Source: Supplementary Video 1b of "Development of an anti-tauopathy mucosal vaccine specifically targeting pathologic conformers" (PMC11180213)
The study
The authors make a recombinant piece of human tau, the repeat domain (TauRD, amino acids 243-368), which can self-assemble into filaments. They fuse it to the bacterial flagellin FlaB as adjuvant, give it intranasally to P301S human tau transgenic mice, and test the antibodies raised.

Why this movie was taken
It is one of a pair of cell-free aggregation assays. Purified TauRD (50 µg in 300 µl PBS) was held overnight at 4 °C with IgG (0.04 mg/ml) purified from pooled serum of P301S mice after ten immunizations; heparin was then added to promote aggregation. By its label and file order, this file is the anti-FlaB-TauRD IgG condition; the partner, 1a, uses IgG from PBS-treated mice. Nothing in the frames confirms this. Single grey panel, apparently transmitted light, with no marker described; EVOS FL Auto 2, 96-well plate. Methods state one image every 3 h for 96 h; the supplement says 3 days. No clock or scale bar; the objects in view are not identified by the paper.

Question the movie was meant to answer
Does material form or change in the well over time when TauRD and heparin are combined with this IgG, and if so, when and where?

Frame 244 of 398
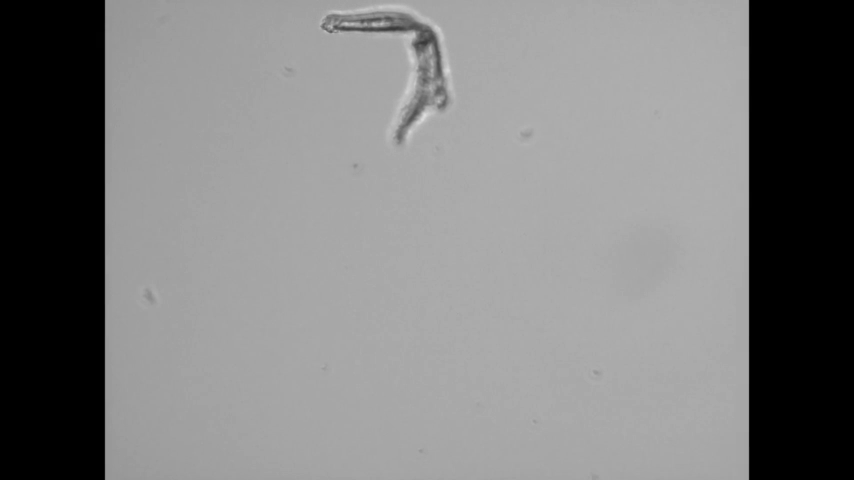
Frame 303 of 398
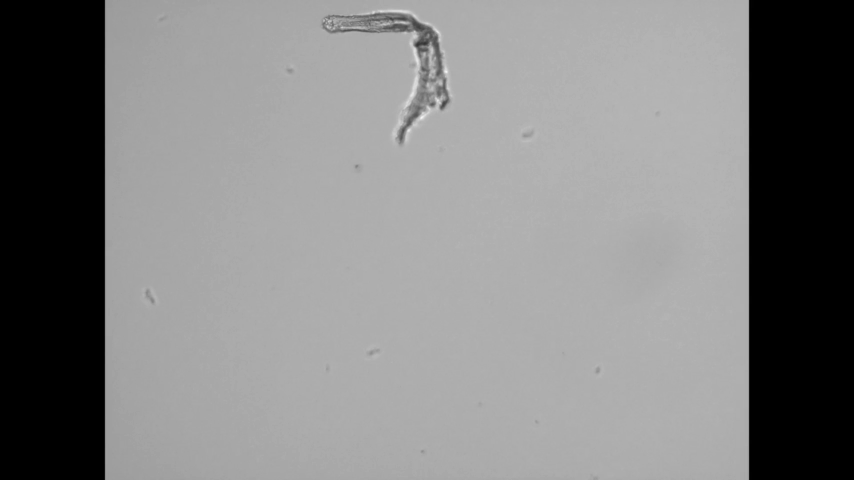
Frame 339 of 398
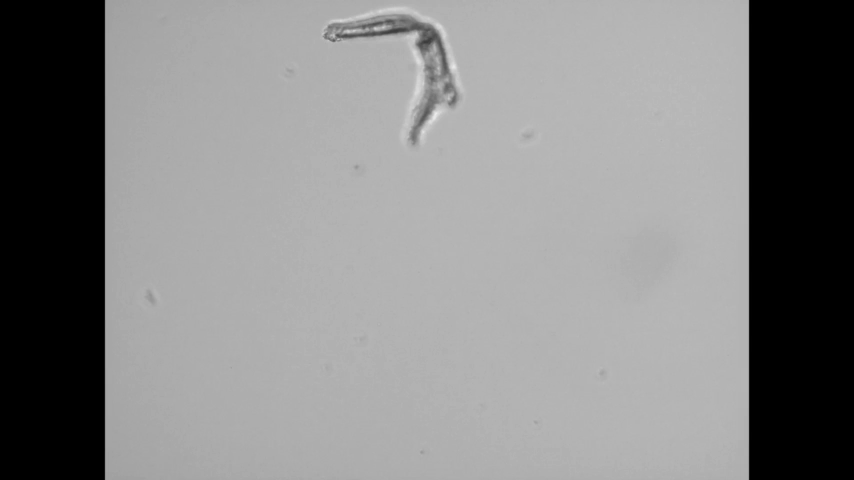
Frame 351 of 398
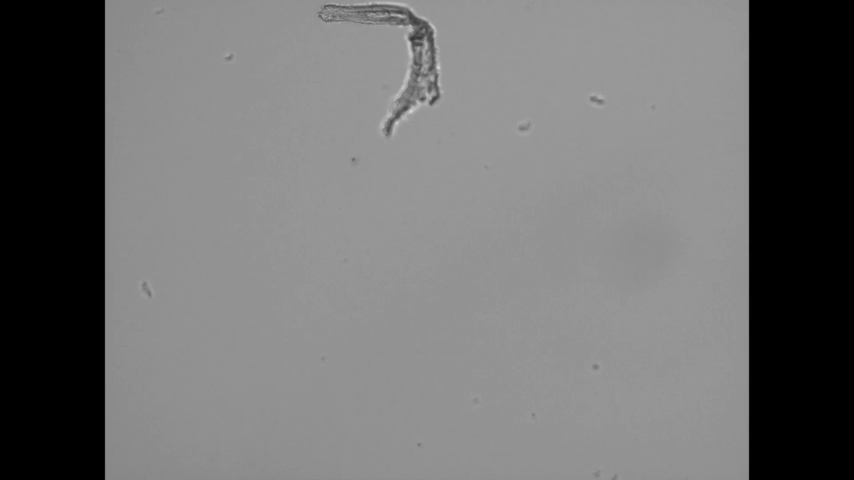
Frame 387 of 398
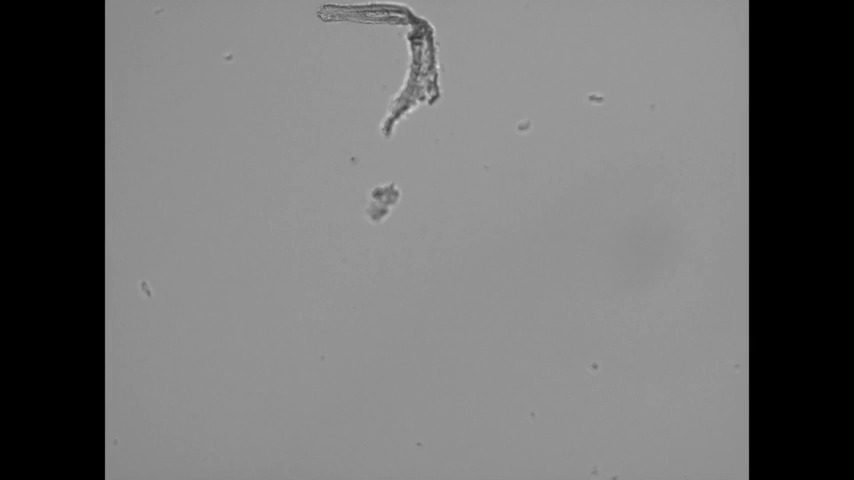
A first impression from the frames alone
The last four held images appear to belong to the start of the assay. Frames show: after frame 339 the large body's turn of about 10 degrees (estimated in the notes) is undone in one step, the view drift and gradual brightening are undone with it, and an upper speck returns to the place it held in frames 1-12 before its hop. Inference: independent physical and instrumental markers would hardly all retrace together, so the file is probably misassembled. This matters because, in playback order, the well seems to gain a clump and an elongated particle at the end. In corrected order it loses them in roughly the first 9-12 h, assuming 3 h per image. The likely sequence is 375, 387, 351, 364, then 1 to 339. The order within the four is less certain than their being early.

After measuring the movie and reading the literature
Movie's last four pictures are really its first
In both published movies of the tau clumping test, the final four pictures appear to have been taken first and were put at the end in two different shuffled orders, so the clump that seems to appear late was really there at the start and then left the view.

The film asks whether tau material forms in a well when antibody from vaccinated mice is present. Played as published, it seems to: a clump and a rod appear in the last four stills. Those stills are almost certainly the first four. No acquisition timestamps are available, so the cause of the error is untested.

The film is 33 stills. Over the first 29, settled specks drift down the view by 6.6 pixels, the image brightens, and the large bent body turns by about 11 degrees. At frame 351 all of this is undone in one step. In 4 of 4 tail stills the specks lie just before their starting place, where backward extrapolation would put them, and the body is back within 1 degree. A small speck sits at its pre-hop place in image 1 and 4 of 4 tail stills, and elsewhere in the other 28 of 28. Resetting a stage or lamp would not do that.

The partner film, with control antibody, resets at the same frame, so 2 of 2 films share the fault. The films drift together (r = 0.98 over 29 stills), but in playback order their tails disagree (r = -0.18). Sorting each by its own vertical drift gives 381, 393, 357, 369 here and 369, 381, 393, 357 there (mid-still frames). Paired that way, vertical drift agrees at 0.998 and horizontal drift, not used in sorting, at 0.988. This pairing ranks first of 24; playback ranks 14th to 17th.

The method has limits. Blind replacement of a known block found the correct end in 8 of 8 trials, but cross-film pairing ranked the true order first in only 10 of 26 known windows, doing well early (first 6 of 6) and poorly late. Brightness does not order the four cleanly, and step-by-step vertical agreement early on is absent (r = -0.15). That the four are early is therefore firmer than their exact order.

In corrected order this field gains no lasting large material late. The clump is in the first two stills, the rod in the first four, then neither is seen, within about 12 hours at 3 hours per still. Floating away is simplest; dissolving is not excluded. This removes an apparent contradiction with the authors' statement that no aggregates were observed, though the large body, unidentified, is in every still. In the control film the large mass is already in the earliest still, and its size changes by 0.2% to the last (a fit that recovers 1% and 3%). That one field does not show it forming; other fields are unseen.

The paper, supplement text and correction do not mention order. The nearest paper opened, PMC8899973, reports mistimed early frames, not reordering. This is a file artefact worth correcting, not new biology.

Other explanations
1. Late plate repositioning plus lamp reset (about 0.02). For: would reset view and brightness in both wells. Against: cannot turn the body back about 10 deg relative to settled specks or return the hopped speck, and wells imaged together should agree in playback order; the playback pairing ranks 14th-17th of 24.
2. Tail comes from a separate earlier scan (under 0.05; a variant of early). For: the films cannot date it. Against: offsets run into image 1 in ordinary steps, 0.73, 0.54, 0.45, then 0.43 px.
3. Film otherwise scrambled or reversed (under 0.01). Against: the first 29 drift coherently in both films. Absolute direction rests on the playback direction of those 29, which is untested.
4. Focus change mimics the body turn (0.02 as full explanation). For: 345 is defocused. Against: in-focus 333 shows 6.9 deg; specks drift separately.
5. Real late aggregation despite antibody (under 0.03). For: playback. Against: the two clump images are the two earliest by drift.

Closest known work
Nearest opened: PMC8899973 (eLife correction): a software bug mistimed the first three images of time-lapses. Same: early frames wrongly timed. Differs: wrong interval, not wrong order, and reported by the authors. Also opened: PMC11180213 (source, passages), which does not report the fault; PMC11213928 (its Author Correction), funding number only; PMC11355451 (passages), stage drift and jitter across samples in multi-sample microscopy, the effect used here as a clock but not for detecting misorder. Not opened, search openings only: PMC7001291 and PMC9627375, antibodies to the tau repeat domain. Left as new: only that these two files are misordered. Searches 23, 25, 30, 31 found nothing closer.

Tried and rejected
Segmented arm slope: failed when defocused, replaced by rotational registration. Whole-field registration in 1b mixes in the turning body; settled specks used instead, with one of four lost in some late frames, so medians. Image similarity: dominated by focus and floating objects. Grey level as a fine clock: ambiguous. Texture-based covered area of the 1a mass: withdrawn, because a 3% and 6% magnified copy was not read as larger (0.619, 0.624). Replaced by a scale fit that recovers 1% and 3% (0.999, 2.999). Automatic object list missed the clump in 381, where it merged with the image edge; seen by eye. First phase-correlation call failed on software version.

